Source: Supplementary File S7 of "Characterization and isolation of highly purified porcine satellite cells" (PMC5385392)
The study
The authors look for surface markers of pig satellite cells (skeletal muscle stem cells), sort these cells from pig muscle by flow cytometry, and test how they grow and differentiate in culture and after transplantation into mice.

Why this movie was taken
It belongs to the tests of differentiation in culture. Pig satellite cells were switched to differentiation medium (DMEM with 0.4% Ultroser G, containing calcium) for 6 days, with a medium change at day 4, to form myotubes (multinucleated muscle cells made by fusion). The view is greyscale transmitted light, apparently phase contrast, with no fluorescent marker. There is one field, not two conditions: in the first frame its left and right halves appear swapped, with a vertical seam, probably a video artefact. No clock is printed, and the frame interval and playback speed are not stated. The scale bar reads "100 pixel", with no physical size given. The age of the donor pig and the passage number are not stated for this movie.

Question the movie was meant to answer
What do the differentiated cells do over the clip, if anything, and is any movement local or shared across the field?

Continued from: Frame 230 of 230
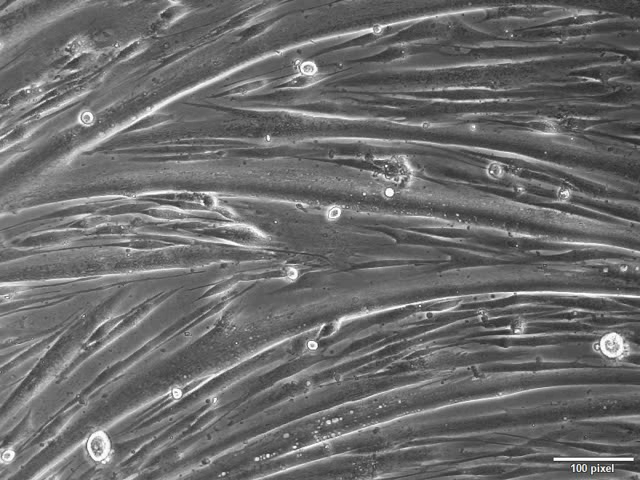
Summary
Satellite cells differentiate by leaving the cell cycle, aligning and fusing into myotubes. Depolarization then releases calcium from the sarcoplasmic reticulum and sarcomeres shorten. Fusion was already well advanced here: long, broad myotubes lie in parallel, fanning bundles, with slender cells between them. Nuclei and striations cannot be resolved, but in other pig cultures in Ultroser G medium striations were present by day 5 and spontaneous contraction was frequent (PMC4574010).

The frame interval is unknown, so times are frame numbers. The overall architecture stays the same through frame 230, but four myotubes twitch repeatedly, forming three units. The long upper and broad central myotubes shorten together 17 times (for example at frames 51, 87, 112, 131, 161 and 183), about every 13 frames. The large lower myotube twitches 11 times in irregular bursts, with none between frames 122 and 193. The droplet-bearing myotube of the lower bundle twitches 29 times, about every 8 frames. Each twitch rises within one or two frames and relaxes more slowly. Shortening is half a percent or less over the lengths that could be followed, so the fibres probably contract nearly isometrically against their adhesions.

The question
The differentiated cells contract spontaneously, and the movement is local, with one shared group. Cells and granules far apart on the same myotube converge at each twitch, while free cells and debris beside it stay still, which image drift cannot explain. The upper and central myotubes start together to within about one frame every time, and both shorten, so one does not merely drag the other. Twitches of the three units coincide no more often than chance predicts, so there is no sign of a field-wide rhythm or fixed spread between units. Mechanical drag reaches only cells attached to or touching a contracting myotube; the tapered cells in the wedges do not follow. I see no sustained contracture, fusion or clear migration. The movie does not show voltage or calcium, so the excitation behind each twitch is inferred.

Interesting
1. The upper and central myotubes converge at one side of the field without a clear boundary and always fire together. They may be two arms of one branched myotube, or separate myotubes coupled electrically. In cultured rat myotubes, bifurcating myotubes were seen and electrical coupling, possibly from incomplete fusion, was inferred (PMC5095645). Confidence in the synchrony is high, in its cause low. Dye injection, and calcium imaging with a gap-junction blocker, would help to separate these.

2. Refractile droplets on the lower-bundle myotube slide with every twitch, and those nearer its lower end travel farther, so they are in or firmly attached to a shortening fibre and not loose debris. They could be lipid droplets or vacuoles marking stress. I am confident of the movement, not of the identity. Lipid and lysosome dyes with confocal sections would separate these.

3. The large lower myotube fell silent for about 70 frames and then twitched as strongly as before, while its neighbours kept firing. Failing excitation is more likely than failing sarcomeres, with moderate confidence. Electrical stimulation during a pause would test this.

4. Slender cells persist in the wedges and do not twitch. They may be myoblasts yet to fuse, a quiescent reserve, fibroblasts or thin, immature myotubes. Confidence in any one identity is low. Staining for PAX7, myogenin, myosin heavy chain and a fibroblast marker would distinguish them.

